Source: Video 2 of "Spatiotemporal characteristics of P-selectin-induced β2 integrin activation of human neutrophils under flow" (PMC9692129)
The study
The authors perfuse neutrophils isolated from healthy donors' blood through a parallel plate flow chamber with a protein-coated floor, and study cell adhesion, calcium signals and β2 integrins under different wall shear stresses.

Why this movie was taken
It belongs to the experiments on how single flowing cells interact with the chamber floor. In these, the floor carried P-selectin (30 ng/mL) alone or with ICAM-1 (500 ng/mL) or GPIbα (20 µg/mL), at 0.1–0.45 dyne/cm²; which coating and shear stress are shown is not stated. One greyscale panel, no labels. The text names no fluorescent marker for this assay, so brightness is probably not a signal readout. Recording was at 100 frames per second on an inverted microscope; whether the file keeps every frame is unknown. No clock or scale bar; flow direction is not given.

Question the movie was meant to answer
How do individual cells move near the coated floor under flow, and does their motion change over time?

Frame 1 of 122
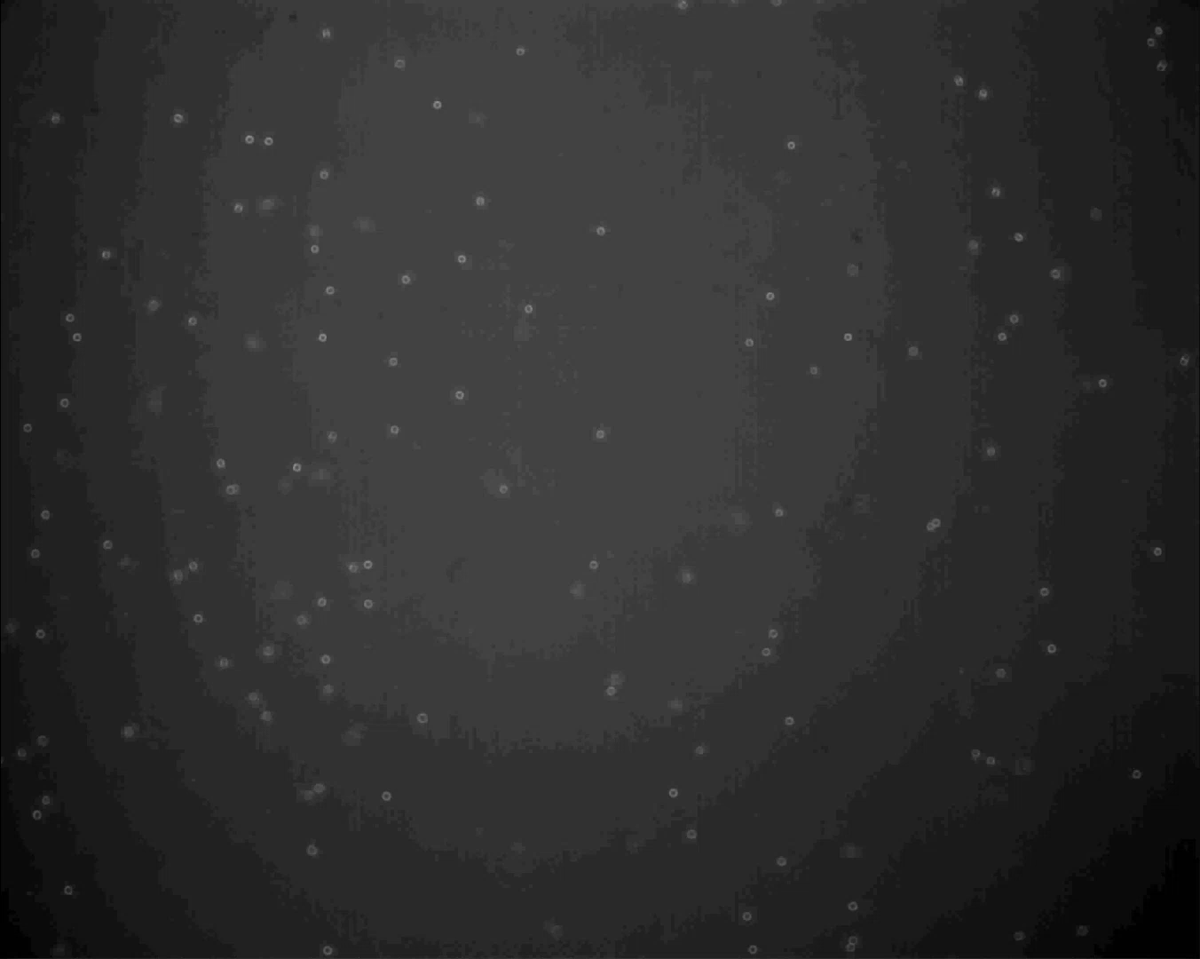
Human neutrophils are being carried over a protein-coated floor that stands in for inflamed vessel wall or for adherent platelets. In such cells, PSGL-1 on the microvillus tips binds P-selectin through bonds that form and break within fractions of a second. Flow drags the cell downstream and turns it, and each new tether at its front replaces one failing at the rear, so a captured cell rolls far more slowly than a free one. If ICAM-1 or GPIbα is also present, β2 integrins can add a second grip: LFA-1 and Mac-1 bind ICAM-1, and Mac-1 binds GPIbα. The experiment asks which cells drift freely, which tether or roll, and whether that changes with time.

At the start, roughly a hundred cells are scattered across the field, mostly single, with a few close pairs. Many appear as small crisp rings lying in one focal plane, probably at or just above the floor, where receptors could reach ligand. Others are blurred discs, so they sit at another depth, probably still suspended in faster fluid. The sharp cells look round, with no obvious spreading or polarised shape at this magnification, which fits unattached or only lightly tethered neutrophils. One frame cannot separate stuck, rolling and drifting cells; their displacements will.

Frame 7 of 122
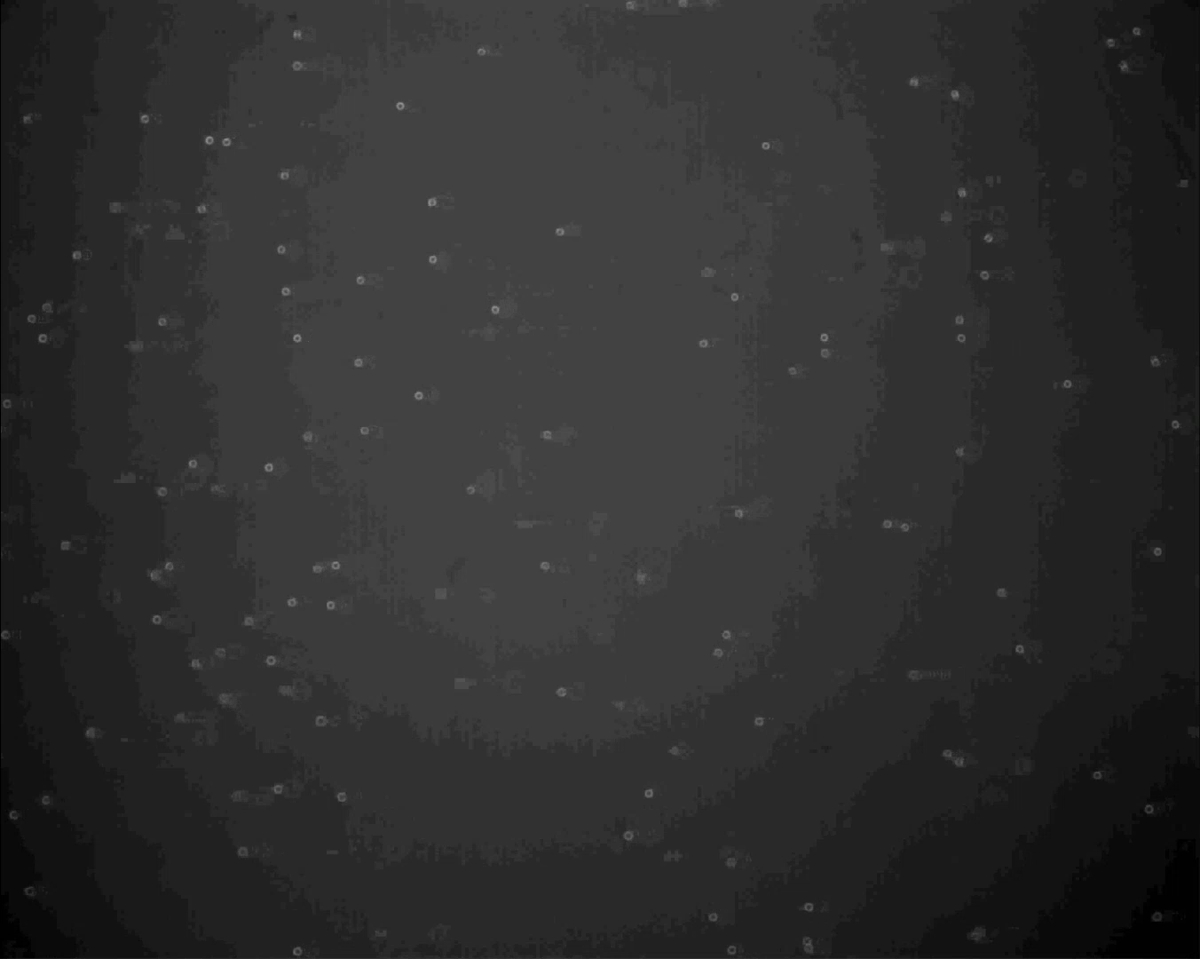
The flow carries nearly all the neutrophils the same way, and their speed depends on how deep in the fluid they are. The sharp ring-shaped cells advance in small, even steps, covering about three to six cell diameters in six frames, whereas at least one blurred cell goes roughly three times as far. In laminar flow, fluid slows toward a wall, so this supports the earlier guess that sharp cells skim the floor while blurred ones ride in faster layers.

Two sharp cells do not move at all while others pass. They are probably held by bonds strong enough to resist the drag, though P-selectin and integrin grips look alike here.

The moving sharp cells differ about twofold in speed. Small differences in height could explain that, as could brief P-selectin–PSGL-1 tethers. None I could follow stops, starts or lurches, so free near-floor drift is the simpler reading, and smooth rolling is not excluded.

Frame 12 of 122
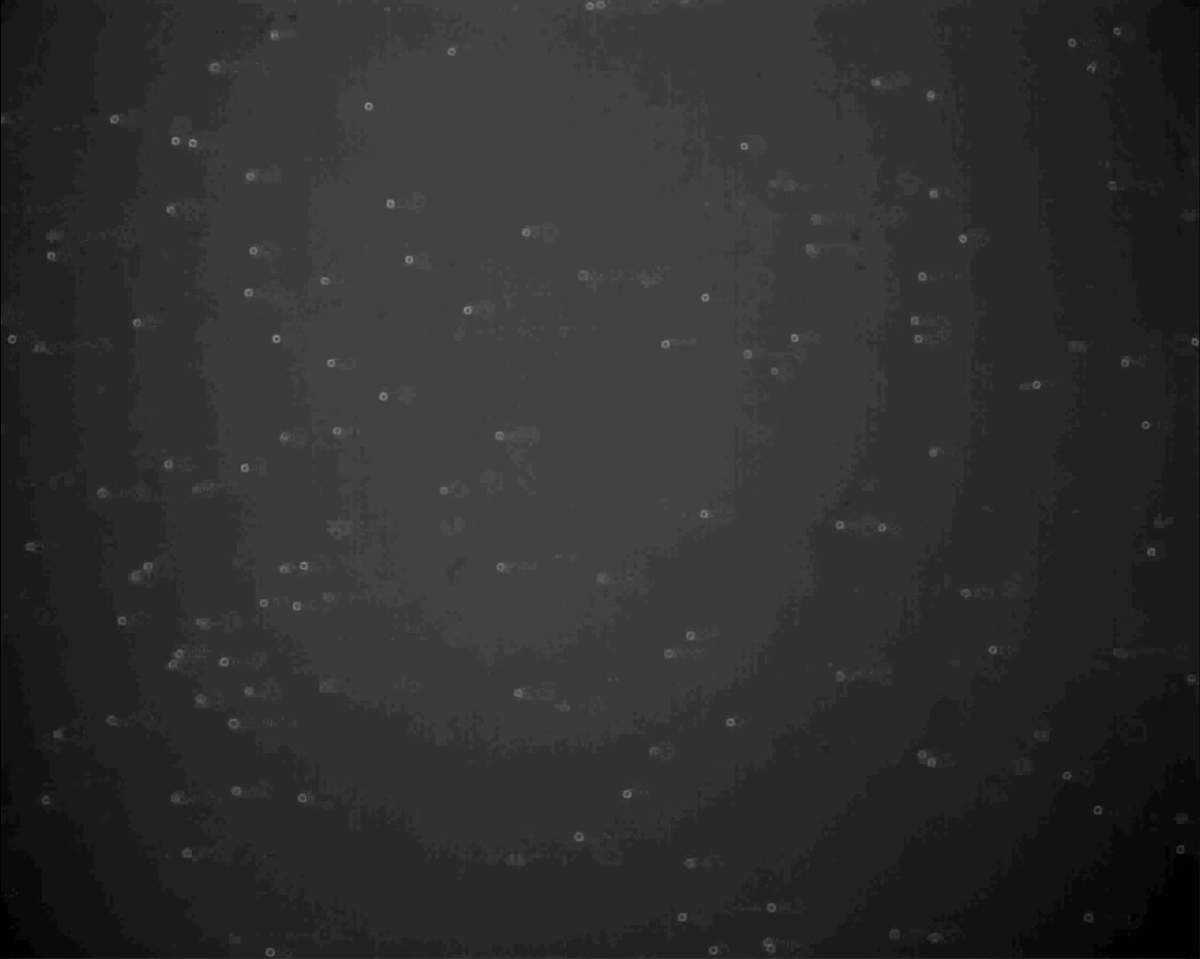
The neutrophils keep travelling as individual particles on the fluid, and nothing suggests that the floor is capturing more of them. Most sharp cells advance another two to six cell diameters in five frames, with roughly even steps, and I see no moving cell arrest. The spread is wider than the twofold I gave earlier: a few fairly sharp cells cover about nine diameters, so a crisp outline alone does not prove floor contact.

Close pairs help separate sticking from flow. Several keep their spacing, as two cells at similar height would, while at least two pairs separate as one cell outruns the other. Height in the shear flow could explain this; so could brief P-selectin–PSGL-1 tethers slowing one partner, but without visible pauses that is a guess.

One cell still holds its position. Another, nearly stationary, shifts by less than one diameter, mostly late in the interval. Its grip may be slipping, or bonds may be letting it roll very slowly.

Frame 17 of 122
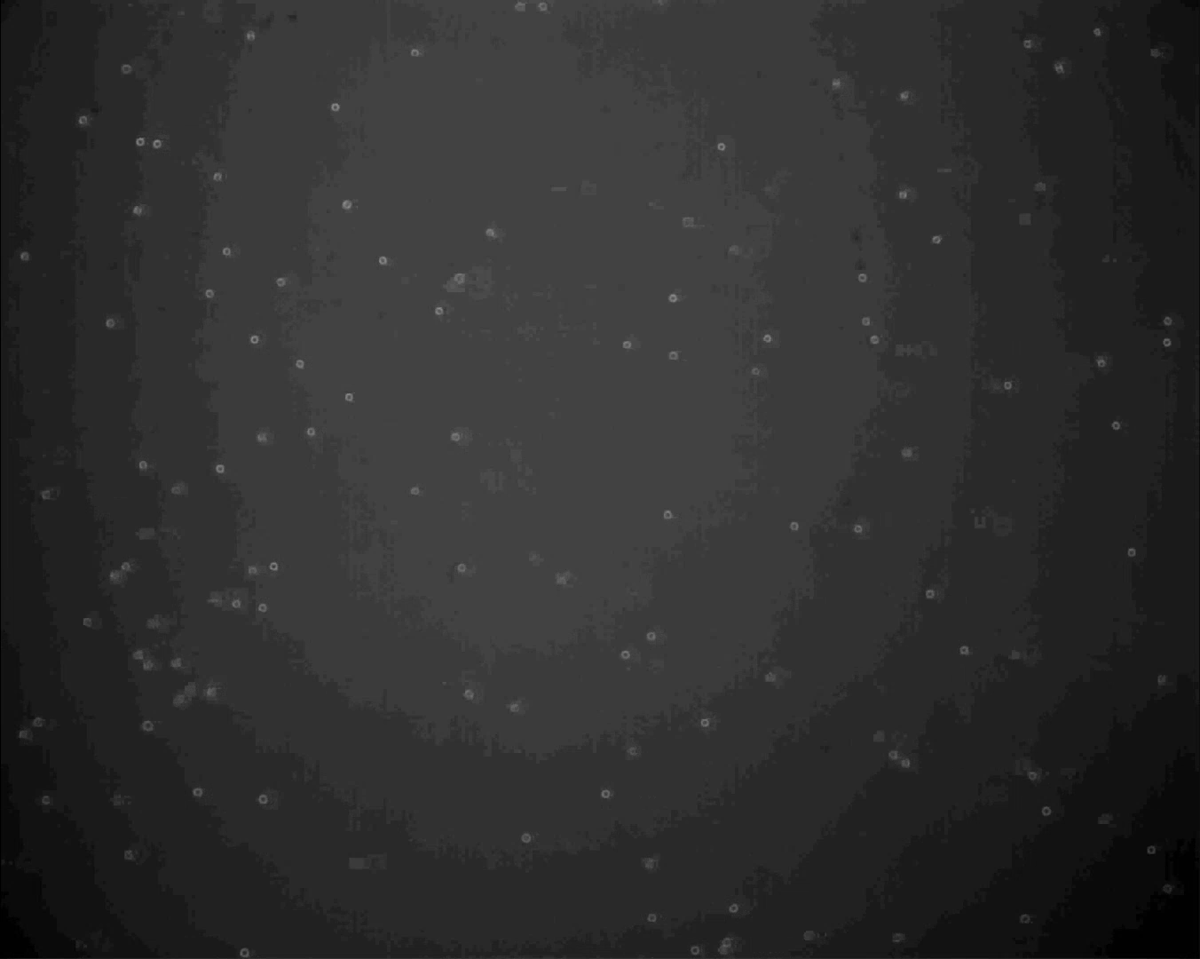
The neutrophils keep streaming past the floor, and still no moving cell visibly arrests. Most sharp cells advance about two to six diameters in these five frames, as before, and the fastest I can follow cover nearly ten. The population therefore shows no slowing that would suggest growing adhesion.

Two cells travelling almost side by side now give a direct comparison: the trailing one draws level and passes its neighbour, yet neither stops. Slightly different heights would do this, because fluid shear carries a higher cell faster. Weak P-selectin–PSGL-1 tethering of the slower cell is possible, but nothing here requires it. Other pairs at matching speed keep their spacing, probably because they share a fluid layer.

One cell near the downstream edge holds its place throughout, so its attachment still withstands the drag. The other, far upstream, has let go: after slipping by less than a diameter it now travels about two, like the slower drifters. A few P-selectin–PSGL-1 bonds failing under drag would explain this release, though the movie does not show which bonds held it.

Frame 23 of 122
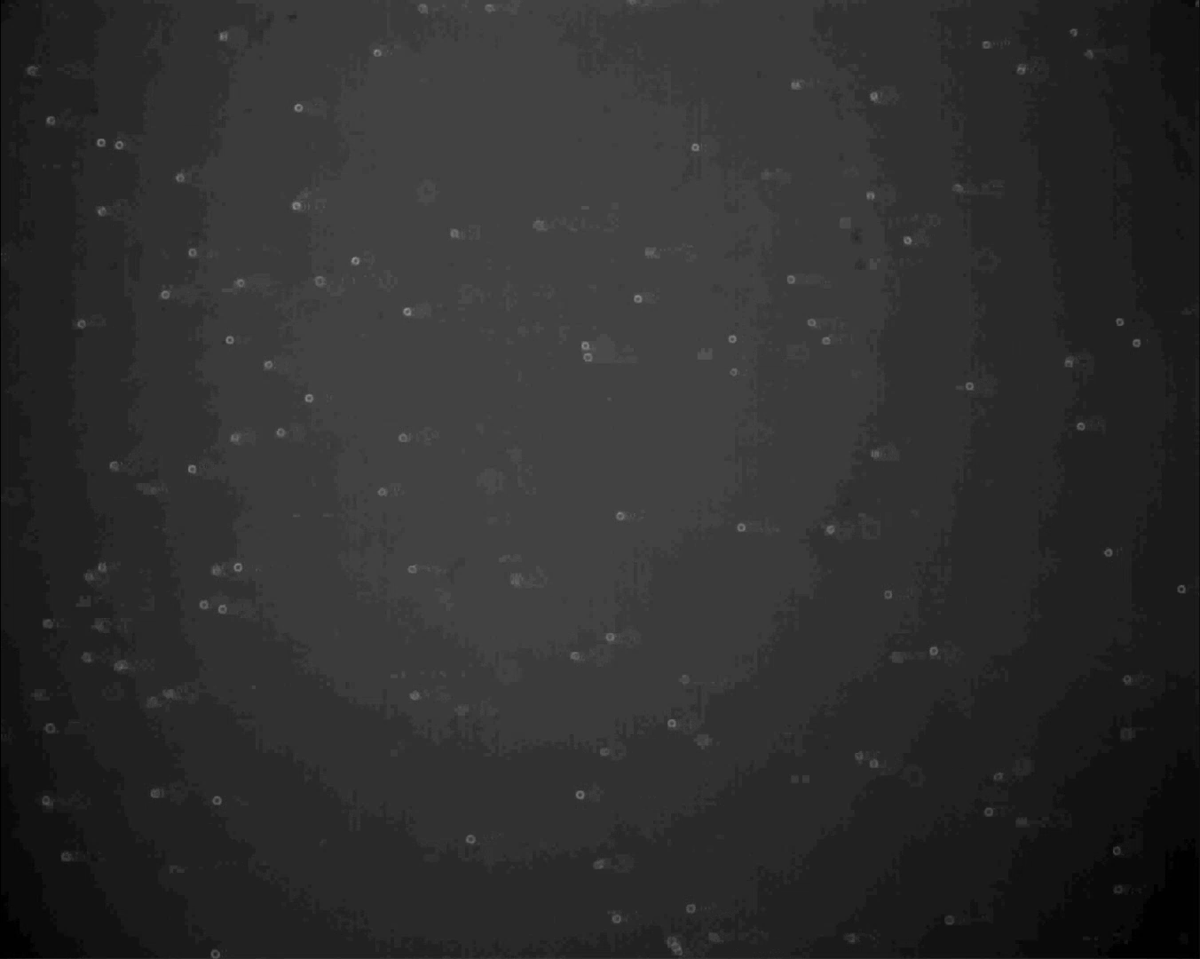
One drifting neutrophil near the side of the field is probably being caught by the floor: it was among the slowest drifters, and over this interval it brakes almost to a standstill after about two diameters. A slow drifter probably skims closest to the floor, where PSGL-1 can reach ligand. A faster pair crosses it in projection as it slows, so a bump is also possible.

Elsewhere the cells move freely. Most sharp cells advance about two to six diameters in six frames and the fastest of them about nine, without progressive slowing. Neighbouring cells take their slightly longer and shorter steps in the same frames. P-selectin–PSGL-1 bonds forming and breaking at random would make each cell falter on its own, so this shared rhythm more likely comes from the flow or the frame timing.

Near the middle of the field, one cell travels about twice as fast as the cell ahead and ends almost beside it, with neither visibly stopping. The faster cell probably rides slightly higher in the shear. Neutrophils can bind each other through L-selectin and PSGL-1, but only continued travel together would suggest that here.

The attached cell near the downstream edge still holds while others pass, so its bonds continue to resist the drag.

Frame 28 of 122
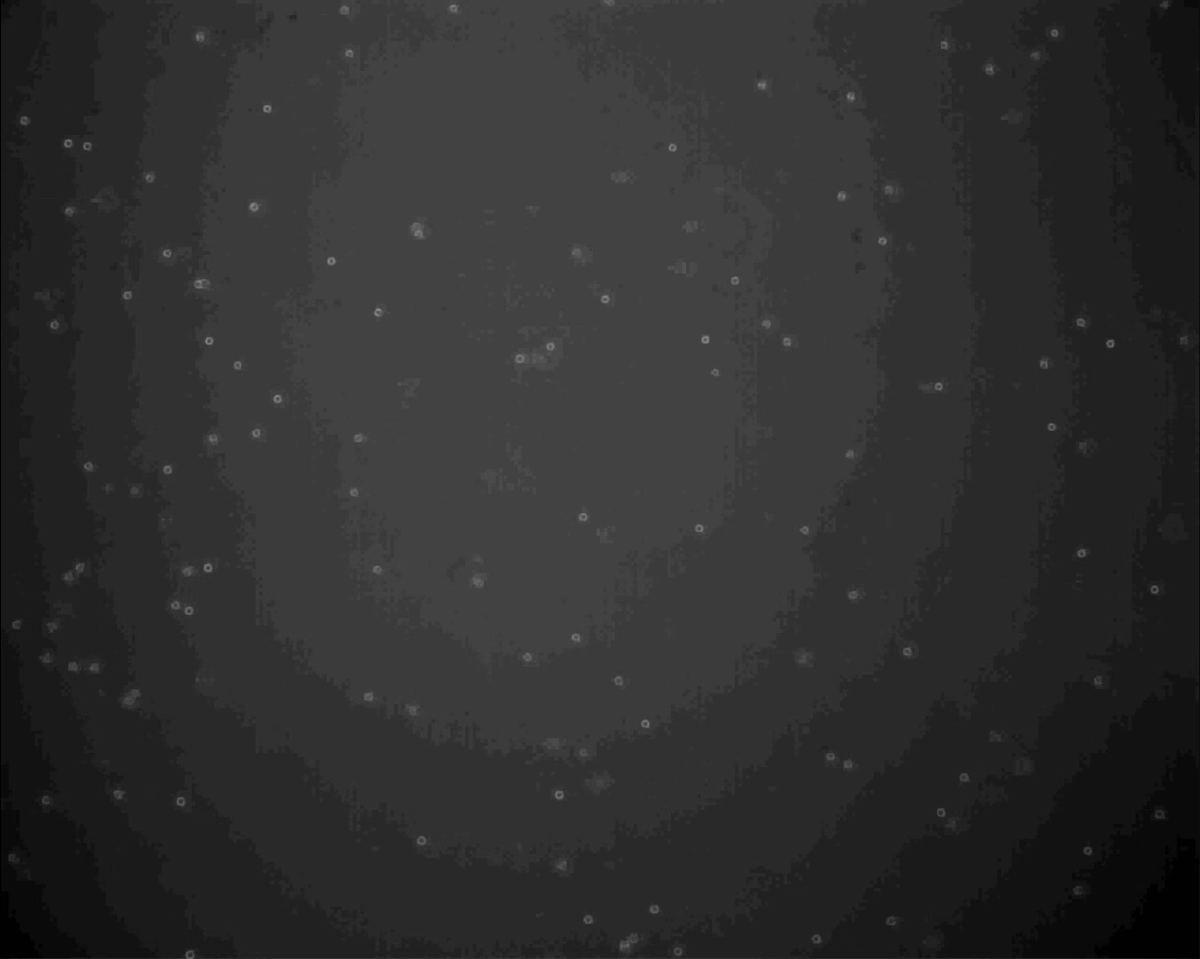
The floor is now gripping more neutrophils. The cell at the side of the field, which drifted until about frame 22, no longer moves. A second drifter near the downstream edge brakes sharply: it covers about two diameters, but only a fraction of one in the last step. New P-selectin–PSGL-1 bonds probably do this, because nearby cells keep their pace. The second cell brakes just after a faster cell crosses it, so contact may have helped, but that is a guess.

The pair I raised as a possible contact argues against cell–cell binding. The faster cell passes its neighbour and pulls ahead by about four diameters, having travelled twice as far, so L-selectin–PSGL-1 bonds did not hold them together.

Most sharp cells still move about two to six diameters in five frames. Faster, blurrier cells cover sixteen or more, and some overlap a slower cell; whether they separate will tell if these are crossings. Fast and slow cells again share longer and shorter steps, which points to frame timing or flow rather than bonds. The longest-held cell near the downstream edge has not shifted.

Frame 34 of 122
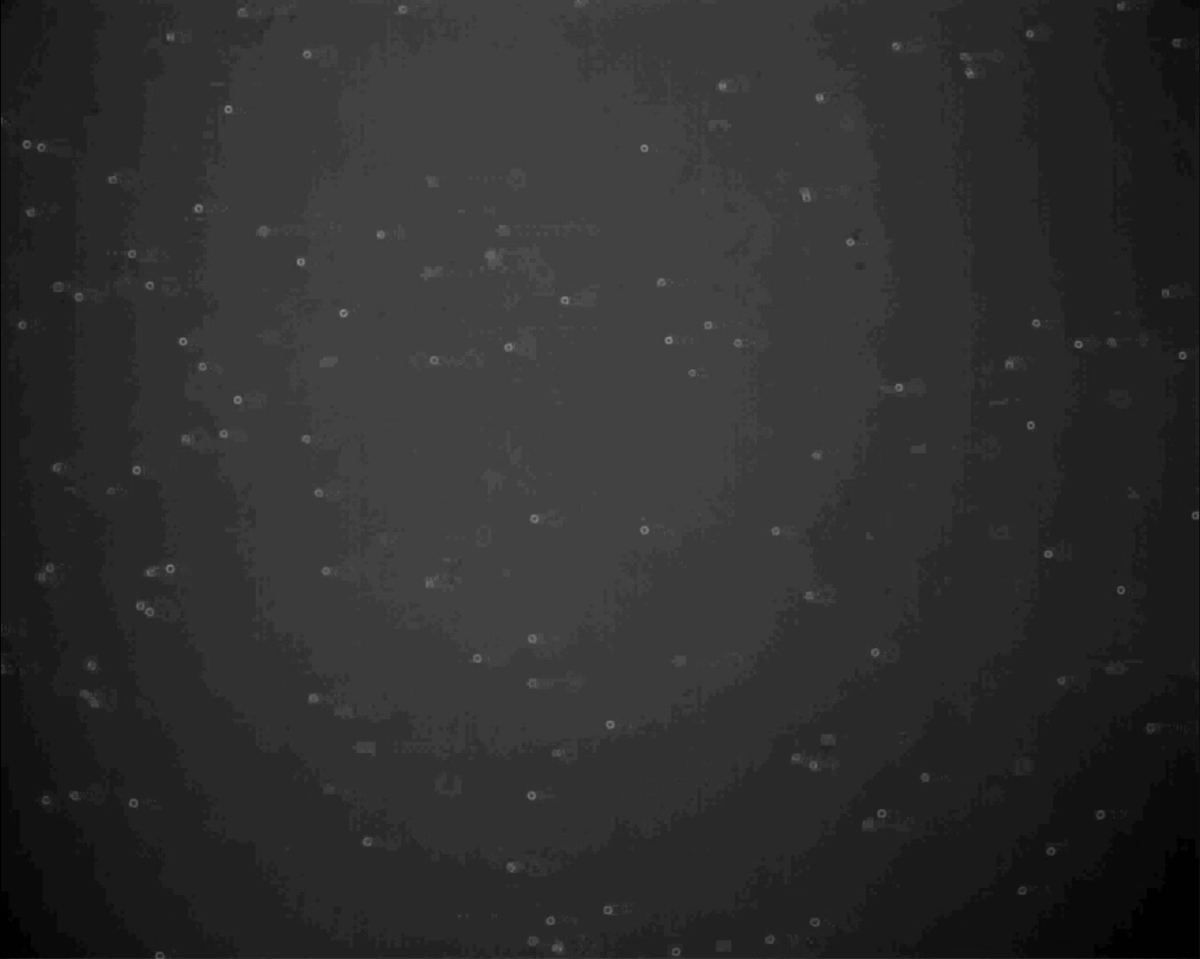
A neutrophil well upstream is captured in plain view: it drifts like its neighbours, brakes over about three frames, and by frame 33 stands still while others pass. PSGL-1 bonds to P-selectin probably form and take the load, though an integrin contribution cannot be excluded. The downstream drifter that was braking now creeps only about a third of a diameter, and the side cell hardly moves. With the longest-held cell near the downstream edge, four neutrophils now grip the floor.

Another cell, upstream at the opposite side, nearly stops for about four frames while a faster neighbour overtakes it, then moves on. A brief tether would explain the falter, as might a collision.

Both contacts from the last note resolve as crossings: the faster cells cover about eighteen to twenty diameters, their partners about four to six, and they separate smoothly. Stable L-selectin–PSGL-1 bonds would have made partners travel together. Most sharp cells drift about three to six diameters. Slow and fast drifters take their shorter steps in the same frames, so uneven frame timing, not bond breaking, sets that rhythm.

